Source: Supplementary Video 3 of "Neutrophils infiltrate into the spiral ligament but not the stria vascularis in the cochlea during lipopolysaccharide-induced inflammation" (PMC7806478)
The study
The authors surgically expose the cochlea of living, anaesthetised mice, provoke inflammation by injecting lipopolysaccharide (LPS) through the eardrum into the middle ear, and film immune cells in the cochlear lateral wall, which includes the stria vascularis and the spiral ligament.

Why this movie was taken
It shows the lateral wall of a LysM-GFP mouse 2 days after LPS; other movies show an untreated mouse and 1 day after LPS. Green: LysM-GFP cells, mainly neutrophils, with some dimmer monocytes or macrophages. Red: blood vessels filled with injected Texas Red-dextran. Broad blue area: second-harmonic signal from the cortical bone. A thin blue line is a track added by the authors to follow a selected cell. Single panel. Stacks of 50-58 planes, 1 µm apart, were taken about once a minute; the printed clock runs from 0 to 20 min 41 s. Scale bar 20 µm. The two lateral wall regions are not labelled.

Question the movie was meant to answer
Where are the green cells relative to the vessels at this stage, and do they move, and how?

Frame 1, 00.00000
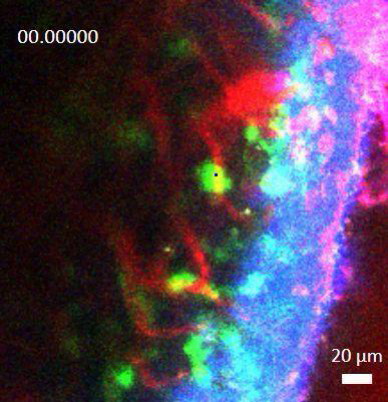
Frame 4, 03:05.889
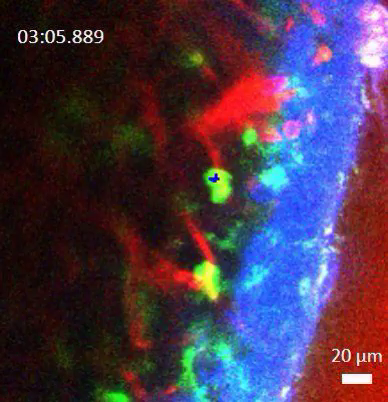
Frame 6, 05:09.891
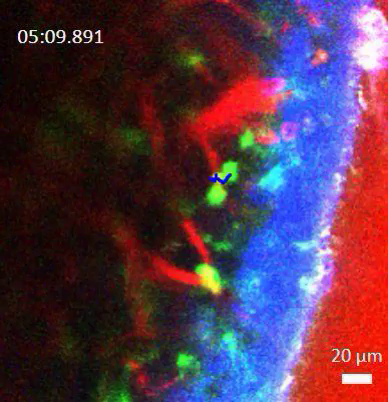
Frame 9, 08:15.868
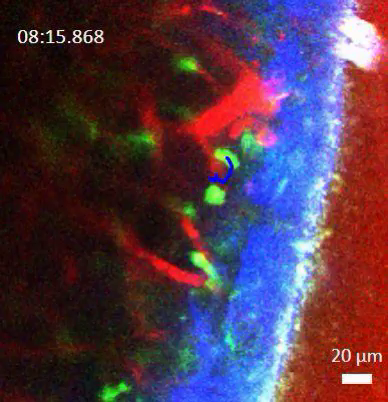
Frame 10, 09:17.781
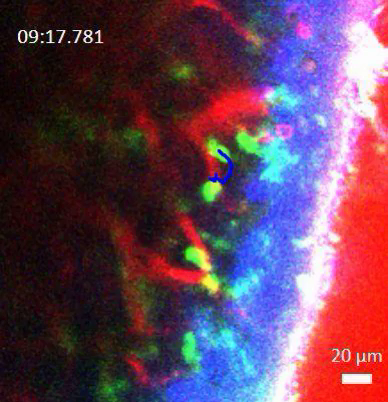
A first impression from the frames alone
A second mobile cell returns to its starting place on the lower arm after a loop through the branch point. Seen: a LysM-GFP cell starts on the lower arm, gathers at the junction by frame 4, extends along the upper arm by frames 7-10, crosses the gap in frames 11-12 and is back on the lower arm at almost the original spot in frames 13-14, before passing to the other side. The junction sits in nearly the same place at both times. The notes describe each leg but not the closed circuit. With the tracked cell's loop, two cells circle capillary segments in the same 20 min. Inference: this could be local patrolling around capillary meshes, or retention by perivascular cues, more than a dominant gradient. Identity is uncertain while the bodies are merged.

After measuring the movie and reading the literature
Immune cell doubles back around capillary fork
In the inflamed inner ear, one bright cell (1 of 1 followed at this spot) went from one branch of a capillary fork to the other and back to roughly a cell's width from its start, a detour that ordinary slow wandering can produce.

What cannot be shown comes first: this is one cell in one movie, seen in two dimensions, and it merges with another green body on the way. The 3D return test the claim needs cannot be run on this file, and the other two movies are too coarse; my linker even loses this cell here.

The route itself is real. A bright LysM-GFP body on the lower arm of a capillary fork reaches the junction, stretches along the upper arm, comes off into the vessel-free gap and lands on the lower arm again, then passes below it. Drift cannot create the gap crossing.

The return is less exact than it looks. The raw 2-3 µm coincidence is partly tissue shift. Three local corrections give about 21-22 µm out and 5-9 µm back; a correction on farther vessels gives 17-20 µm at those frames. The lower arm's slope also changes. 'About a cell's width, in projection' is fair.

Identity is likely but unproved. A dim second body waits at the junction, and the two are one blob in frames 4-9. The traveller's green signal is 66k units before and 61-76k after; the junction body goes from 17k to about 27k and back to 17k. The cell that leaves thus resembles the one that came. The equal peak brightness on parting and focus changes argue for caution.

Is it special? Path-matched random walks that go 20 µm out come back within 9 µm in 1-5% of cells, or in 5-24% of sets of five movers, the number counted here; within 5 µm, 1-9%; within 17.5 µm, 46-66%. Wandering can explain the event, but a very close return would be unusual, so local retention keeps about 20%. Patrolling and a perivascular cue are untested. 'Two cells circle capillaries' is unsupported for this cell: up to frame 13 it stays inside the V.

The paper plots the class: slow, low-displacement interstitial cells and doubling-back tracks in Fig S2. Fig 3 leaves this cell unmarked; Figs 4, 5 and 6 hold no tracks, and Fig 5 allows a neutrophil or, less often, a macrophage. Nearest in print, the same laboratory saw neutrophils migrating within 20 µm for 30 min, and crawling beside vessels, in LPS-inflamed brain.

Verdict: a genuine, modest doubling-back, a new example of known confined migration. What is left as new is only the fork and the second green body beside it, whose role is unknown.

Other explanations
1. Perivascular retention or active patrolling. About 20%. For: stays within about 22 µm on local corrections, path partly on vessels, low chance figure if return is truly 5 µm. Against: 1 cell; 30 µm on the fourth correction; crosses vessel-free gap; no signal, pericyte or chemokine label; no 3D return statistics.
2. Two-cell swap or exchange at the junction. About 12%. For: merged in frames 4-9; junction body brightens from 17k to 27k and equals the leaver in peak. Against: leaver's total (61-76k) matches arriver's (66k), junction body was 4 times dimmer and remains small; area 309-464 px afterwards, 465 px before (the 309 px of frame 13 is a mismatch, possibly focus).
3. Drift or changing plane produces the apparent return. About 3% for the whole route, but shown for the near-perfect coincidence. The gap crossing is visible against both arms.
4. Crawling inside the lumen or circling a capillary. Low: body is free of red in frame 12; through frame 13 the path stays within the V. Red overlap in frames 1-4 leaves depth open.

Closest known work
Nearest: PMC7753044 (opened; same laboratory, LysM-GFP, LPS-inflamed brain): neutrophils keep migrating within a 20 µm radius for 30 min, and some crawl along the perivascular region. Same: confined movement, vessel following. Left as new: only the organ and one route through a capillary fork past a second green body.
PMC9672103 (opened in passages): neutrophils crawl abluminally along pericyte processes in cremaster venules and meander more without mast cells or after IL-17A blockade. Differs: venules, sub-endothelial, early TNF response.
PMC6754587 (opened in passages): LysM-GFP neutrophils crawl randomly at 5.8 µm/min in lymph nodes. Differs: uninflamed node, no fork.
PMC7806478 (opened): source, Fig S2.
PMC9715433 (not opened, abstract only): lymphocytes in the perivascular channel of high endothelial venules.

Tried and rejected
Straight-line apex fits: overshoot because arms curve. Phase correlation on the V: unstable. Green-masked registration kept, but near and distant vessels disagree. Automatic linking: fails on this cell. First random-walk limits were too loose; replaced by checks. My earlier assumed six movers replaced by the 5 counted automatically. Reading the authors' blue line from pixels: line fragments were not ordered well enough to measure a second loop, so 'two cells circle' was not tested by it. Merged-blob areas vary 590-957 px in frames 4-8, too much to prove identity.

